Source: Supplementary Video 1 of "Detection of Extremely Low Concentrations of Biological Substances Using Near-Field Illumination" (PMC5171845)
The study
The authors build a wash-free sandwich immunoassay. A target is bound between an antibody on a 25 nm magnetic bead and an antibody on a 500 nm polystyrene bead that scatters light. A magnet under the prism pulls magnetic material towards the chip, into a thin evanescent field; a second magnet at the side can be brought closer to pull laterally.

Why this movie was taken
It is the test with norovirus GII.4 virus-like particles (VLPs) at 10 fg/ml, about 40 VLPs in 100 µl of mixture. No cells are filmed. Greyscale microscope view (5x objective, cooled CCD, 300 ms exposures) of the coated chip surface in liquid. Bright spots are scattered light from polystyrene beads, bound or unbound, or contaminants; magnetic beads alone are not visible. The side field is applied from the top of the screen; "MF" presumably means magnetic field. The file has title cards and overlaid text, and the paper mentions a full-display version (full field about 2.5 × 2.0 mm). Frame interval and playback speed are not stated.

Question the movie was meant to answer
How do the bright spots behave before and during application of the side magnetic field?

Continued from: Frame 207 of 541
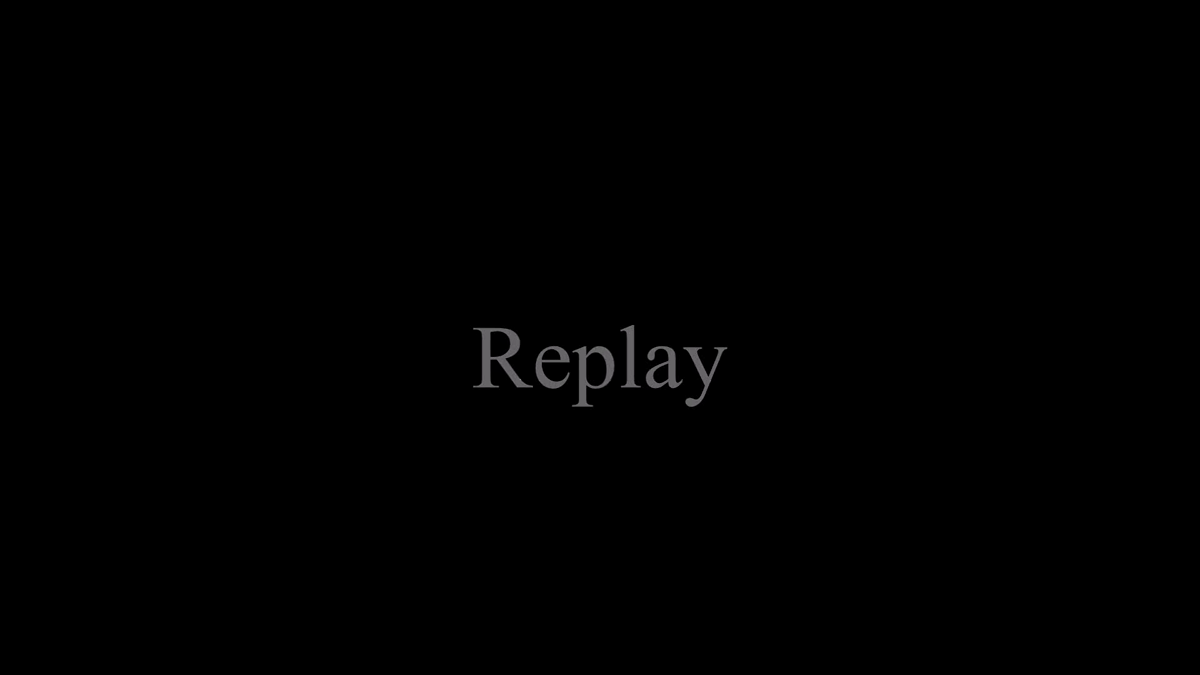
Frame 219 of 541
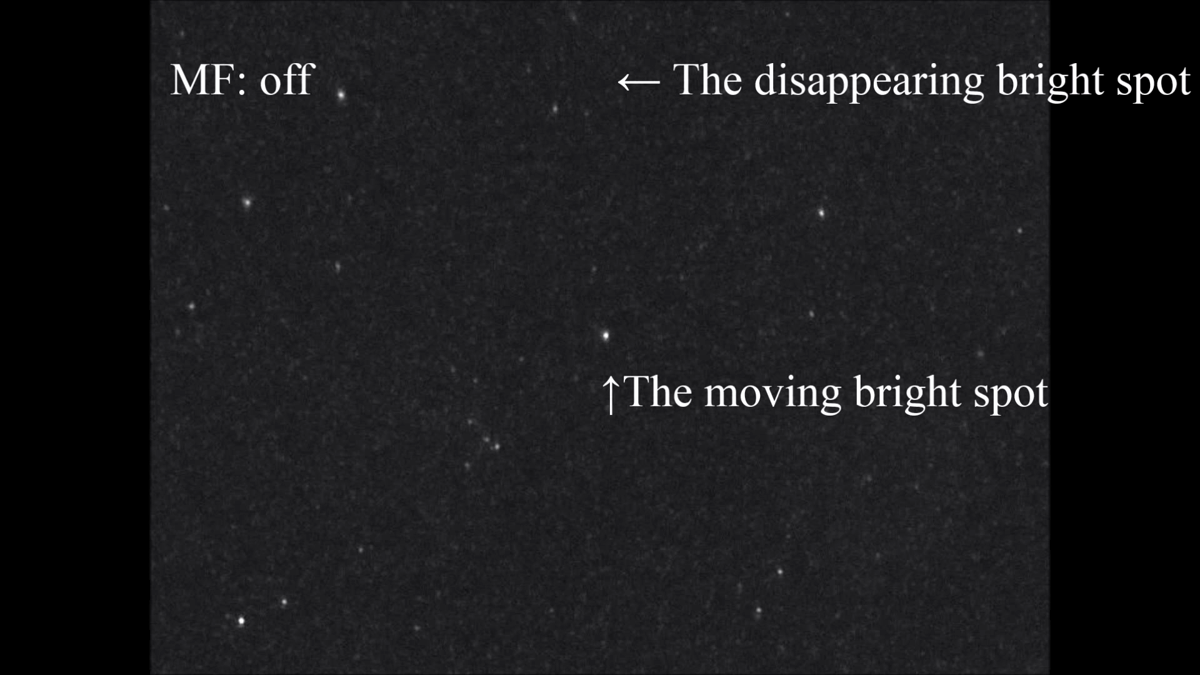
The replayed run now gives the system a labelled baseline: with "MF: off", presumably meaning the side magnet only, the particle the authors mark as moving sits back near the centre, at the start of its path. It is there because the recording restarted, not because it drifted back. It scatters as one compact, bright spot, so its polystyrene bead lies well inside the evanescent field before any lateral pull. The magnet under the prism probably holds magnetically linked material near the chip, though a free bead or one stuck to the surface would look the same here.

The label for the disappearing particle has no clear spot at its arrow tip; the nearest is a faint one a short way off, so I cannot tell whether that bead is still present. A single view cannot show that anything is still. The useful test is whether the central particle waits for the label to change before it advances.

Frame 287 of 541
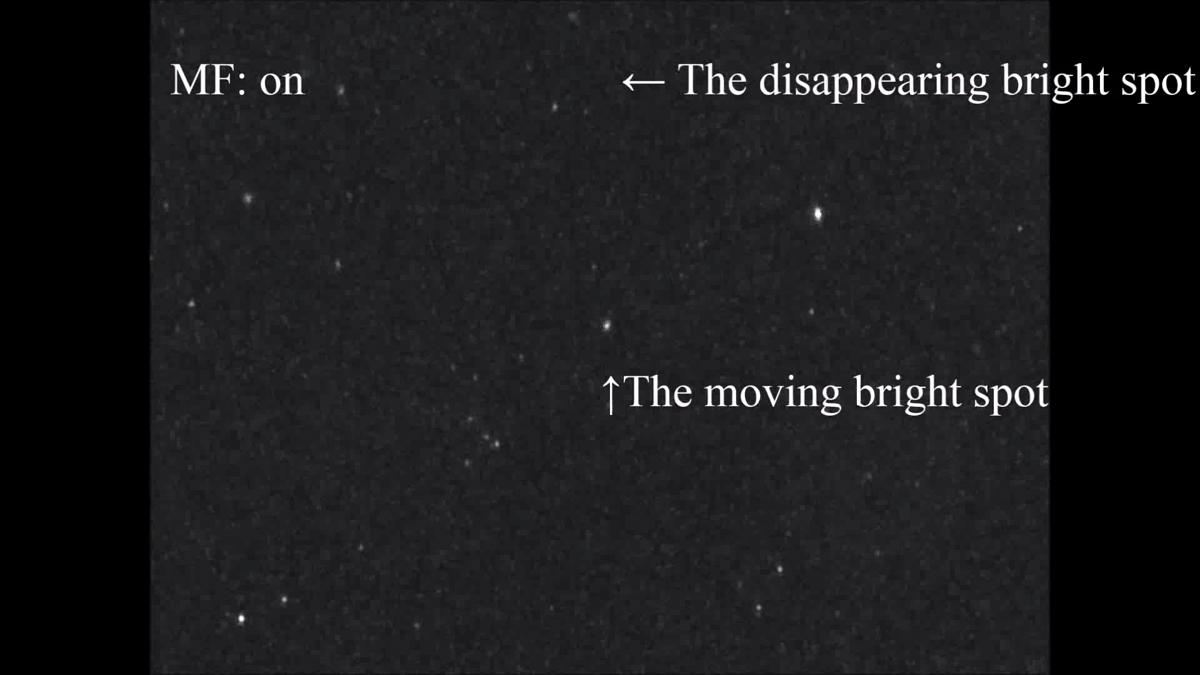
The central particle passes the timing test: with the side field labelled off it only wanders, about half a micrometre between pictures and within roughly 3 µm overall, then it sets off toward the side magnet as the label turns on. It is already about 6 µm along relative to its neighbours. They also shift that way by 1–2 µm, probably because the chip or view was disturbed as the magnet came close. This makes magnetic linkage likelier, though it is still one particle from the same run and gives no direct proof of a VLP bridge.

Before the field, this particle dims sharply without travelling. The upper-right and upper-left ones flicker and wobble about fixed points while other neighbours lie still, so they are probably loosely tethered, changing height or angle without any side magnet. The upper-right particle brightens most once the field is on, yet it does not advance; magnetic reorientation is possible, but so is more flicker.

The "disappearing" bead is caught here: a compact spot flashes on, off and on again at the arrow tip shortly before the switch, and it is gone from the first picture labelled on. The side pull may have lifted it out of the evanescent field, but it had already blinked out with the field off, so Brownian motion alone could do the same.

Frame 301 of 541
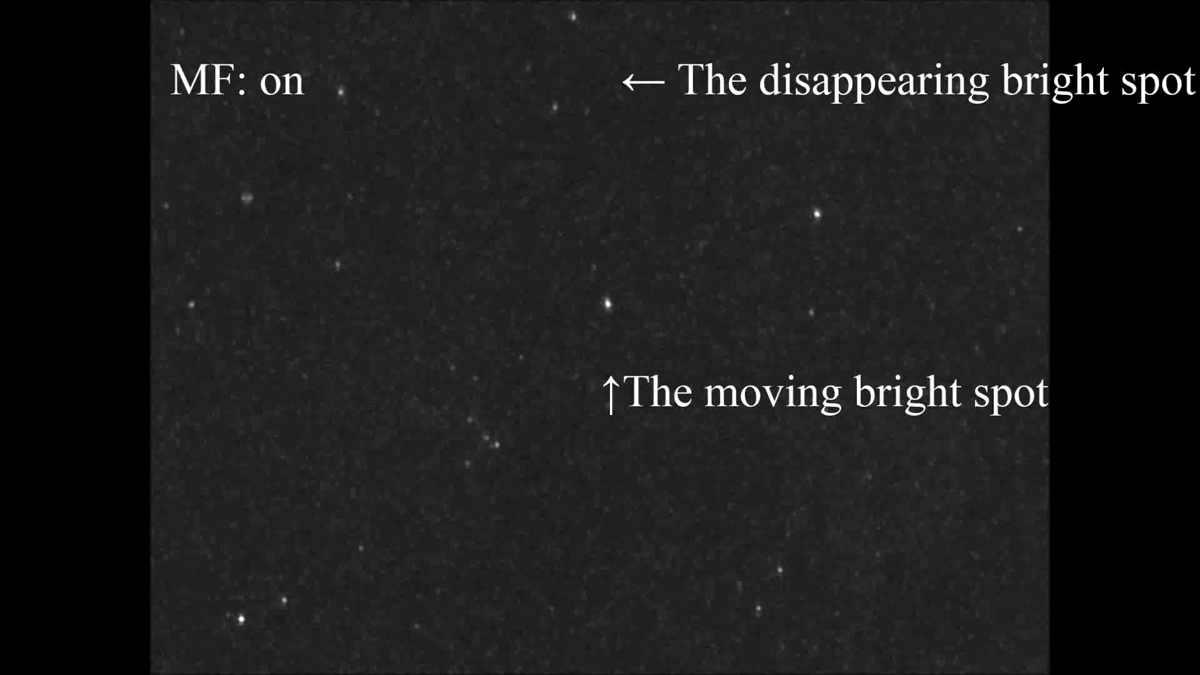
The particle marked as moving is now being pulled steadily across the chip, as expected when polystyrene is coupled to magnetic material. With the side field on throughout, it advances almost straight toward that magnet in similar steps of about 4 µm, roughly 15 µm in all, while its neighbours keep their places. Before the field it wandered only about half a micrometre between pictures. The joint shift seen earlier has not continued, so flow or chip drift cannot explain this run. Even steps fit a pull balanced by drag. Since one 25 nm bead pulls only weakly, the particle probably carries many, through VLPs or nonspecific sticking. It brightens early and remains well lit, so it is not being lifted out of the evanescent field.

The upper-right particle fades almost completely and then recovers without advancing, all with the field on. That weakens my suggestion of magnetic reorientation and favours flicker of a loosely held bead changing height or angle. A bead close to the magnet-side edge brightens strongly in place, which again needs no travel. The "disappearing" bead has not returned at its arrow.

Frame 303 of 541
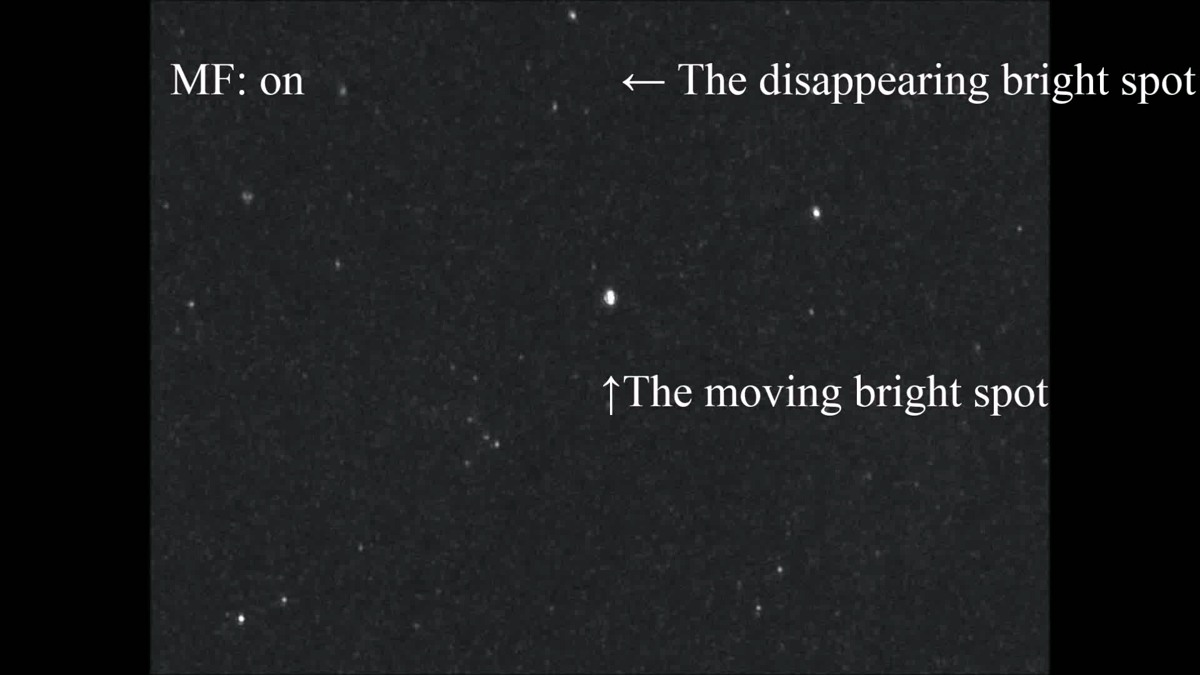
The particle marked as moving takes another step toward the side magnet, roughly 4 µm, while nearly all its neighbours stay within about a micrometre. This extends the field-on run and again fits polystyrene coupled to magnetic material. The whole advance comes in one update, and the next picture looks like a repeat of the same exposure, so its stillness is not evidence of the particle sticking.

The particle also scatters more than twice as much light after the step, and its core is saturated, so the true rise is probably larger. It has probably dipped closer to the chip, where the evanescent field is stronger, or turned. Its image is slightly stretched along the direction of travel, but it was at least as stretched before the field and many fixed neighbours are too, so the shape gives no sign of a bead cluster aligning with the pull. A brighter signal says nothing about whether a VLP forms the bridge.

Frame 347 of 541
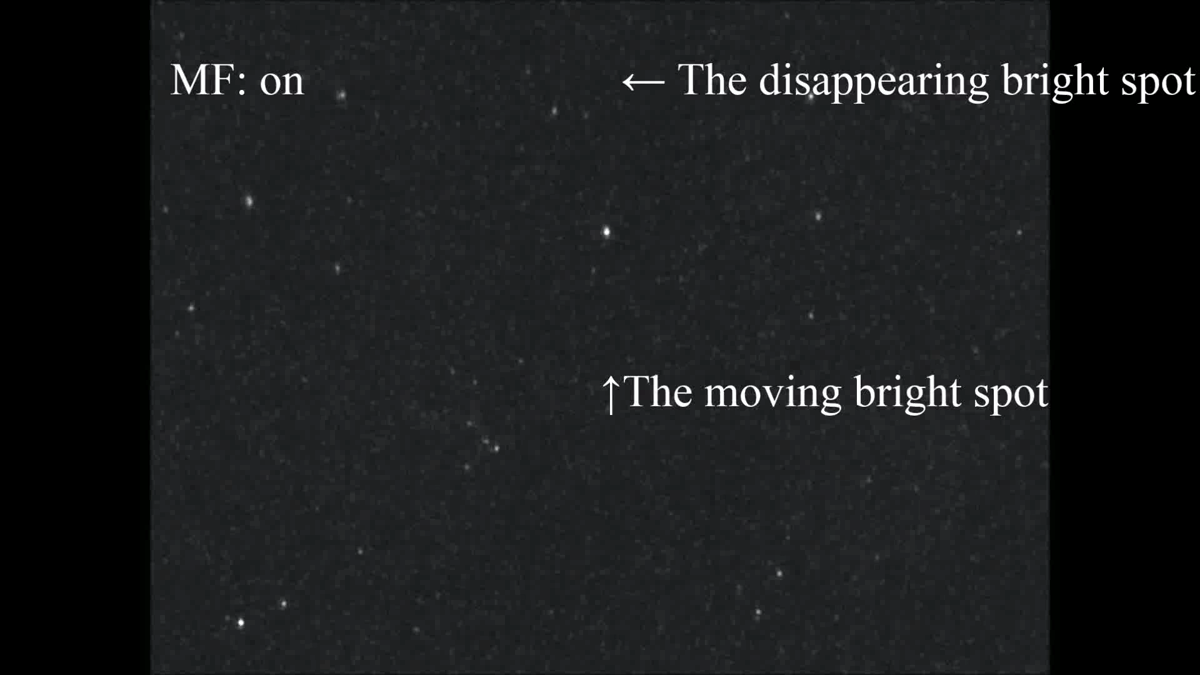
The particle marked as moving continues toward the side magnet, then stops although the label still reads on. It covers roughly 46 µm in steps of about 3–5 µm, so drag-balanced magnetic pull still fits, and then stays within about a quarter of a micrometre over several pictures. As it stops, all its neighbours shift together by about 2 µm away from the magnet. That reverses the small shift that accompanied the start of the pull, so the magnet may have been moved back and the pull may have ended. Chip contact is the alternative: the particle jitters less now than it did before the field, though only a few pictures show it. The upper-left particle brightens during this stillness, so a held image cannot explain it.

The moving particle dims sharply as it stops, then recovers, while the upper-right one vanishes, returns at full brightness, vanishes again and faintly reappears in place, fitting changes in height or orientation.

The bright bead close to the magnet-side edge fades where it stood just before the joint shift, so it probably left the evanescent field. It is not the one labelled "disappearing", which sat at the arrow tip and has not come back. VLP bridging remains unproven.

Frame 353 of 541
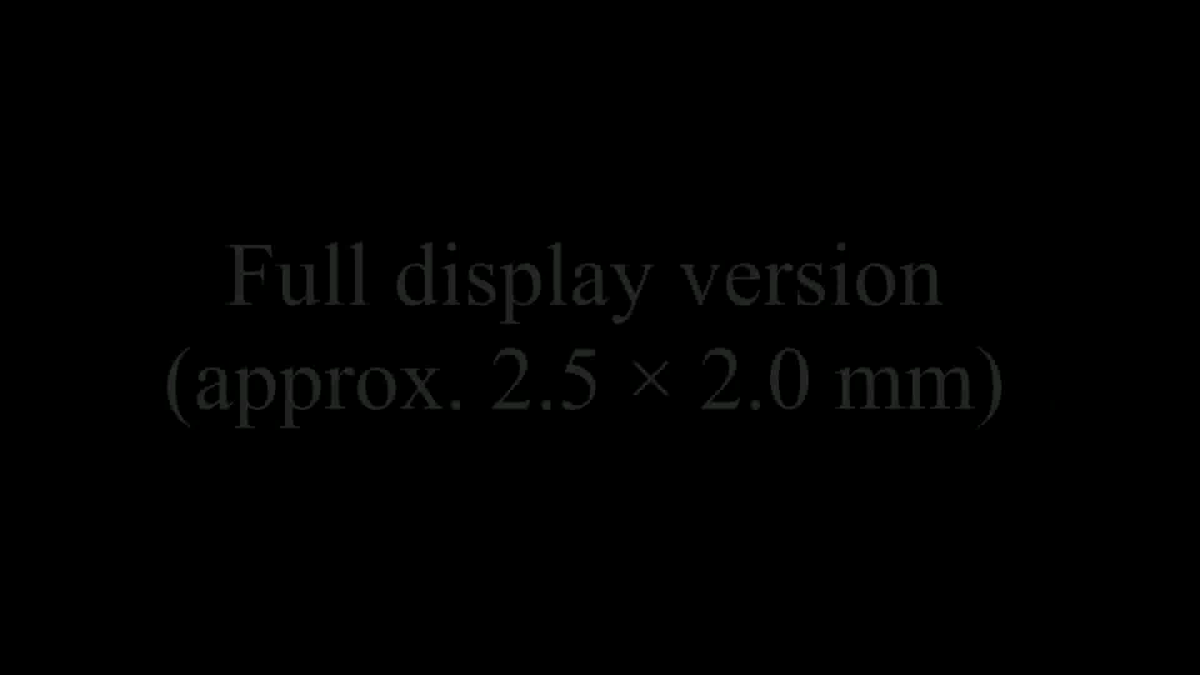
The particle pulled toward the side magnet shows no further advance before the replay ends, and the chip then gives way to a card announcing a full display version of about 2.5 × 2.0 mm. These last views repeat one exposure, so they add little on why it stopped. As the labels clear, no bead stands out where the "disappearing" arrow pointed, and the spot uncovered beneath its text is not a new arrival.

The card implies that the earlier clips were a cropped, enlarged part of the chip. Within it the particle advanced almost straight under the field while its neighbours stayed, so magnetic linkage remains likely and VLP bridging unproven. A wider view could show whether other particles respond to the side field, and whether they start and stop together with this one.

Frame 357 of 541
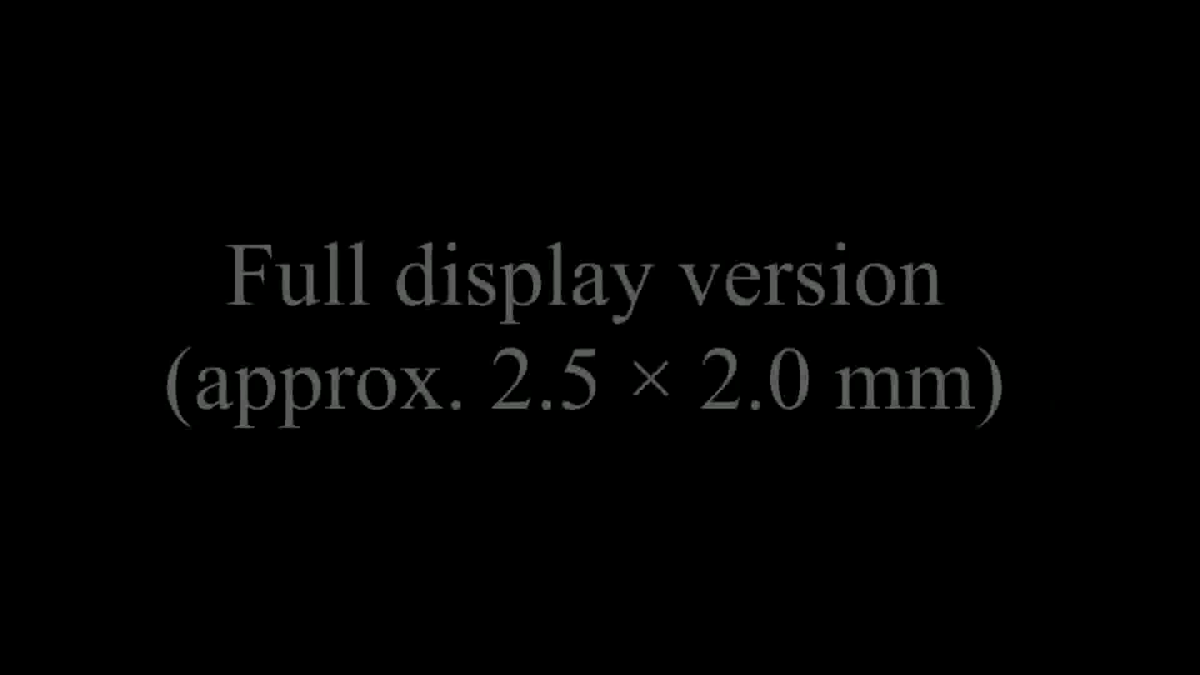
The beads and any VLP complexes remain out of view while the "Full display version" card brightens, so this interval adds nothing about binding, adhesion or magnetic pull.

The stated area does help set expectations. If the liquid were about 1 mm deep (my guess) and the magnet below brought down everything directly above, a 2.5 × 2.0 mm field would draw on about 5 µl, or roughly two of the 40 VLPs. Only a few particles should then be genuine complexes, and one clear mover would be plausible. Many particles advancing together would instead suggest magnetic beads stuck nonspecifically to polystyrene, or bulk flow.

The wider view probably shows the same run, so the same particle moving again would not be independent evidence. Particles outside the earlier crop would be.

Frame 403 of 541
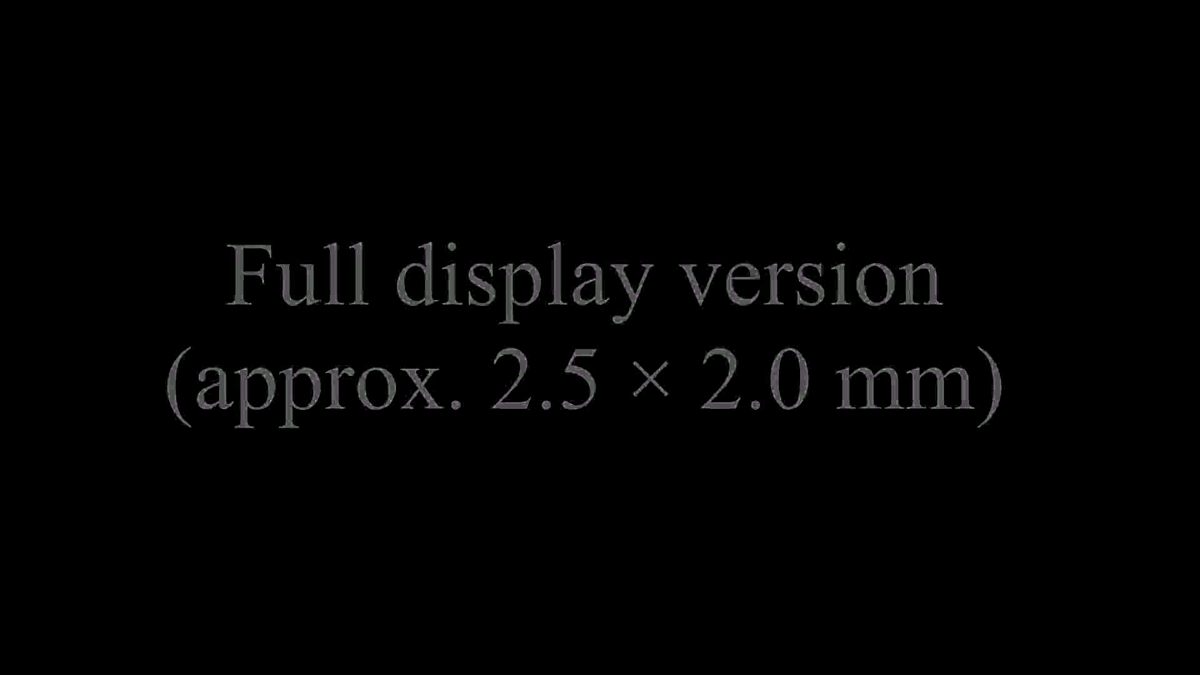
The beads and any VLP complexes stay out of view while the "Full display version" card brightens, holds and fades, so this interval says nothing new about binding, surface adhesion or magnetic pull. The evidence stands as before: one particle is probably linked to magnetic material, a VLP bridge is unproven, and the cause of its late halt is open.

When the wider chip surface appears, two things would be informative: whether any particle outside the earlier crop also advances toward the side magnet, and whether such a particle stops when the first one does. A shared stop would favour the pull having ended over local adhesion to the chip.

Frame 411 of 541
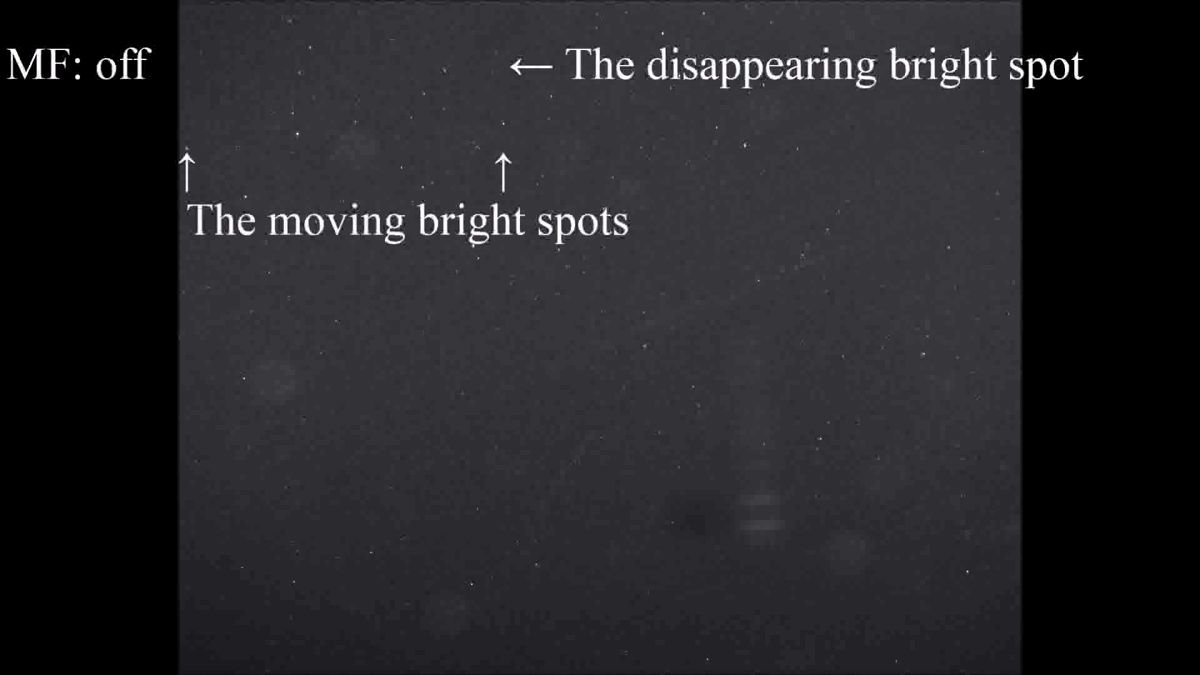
The chip surface now returns over a wider area with the side field labelled off, and it holds many more scatterers than VLPs could account for. Dozens of spots lie in this one field, whereas the whole 100 µl holds only about 40 VLPs. Most are therefore probably free or stuck polystyrene beads, contaminants or surface defects, which is why movement has to be the test for a complex.

The authors mark two moving particles: one close to the far left edge and another in the half nearer the side magnet, which is the traveller from the enlarged clips. The two scatter with similar strength here. The left one lies outside that crop, which spans only about 0.6 mm, so it could be a second magnetically linked particle. Two movers would match my rough estimate of two complexes, but that rested on a guessed liquid depth, and nonspecific linkage remains possible.

No clear bead stands out at the "disappearing" arrow. A single view cannot show motion; both marked particles should wait for the field before advancing.

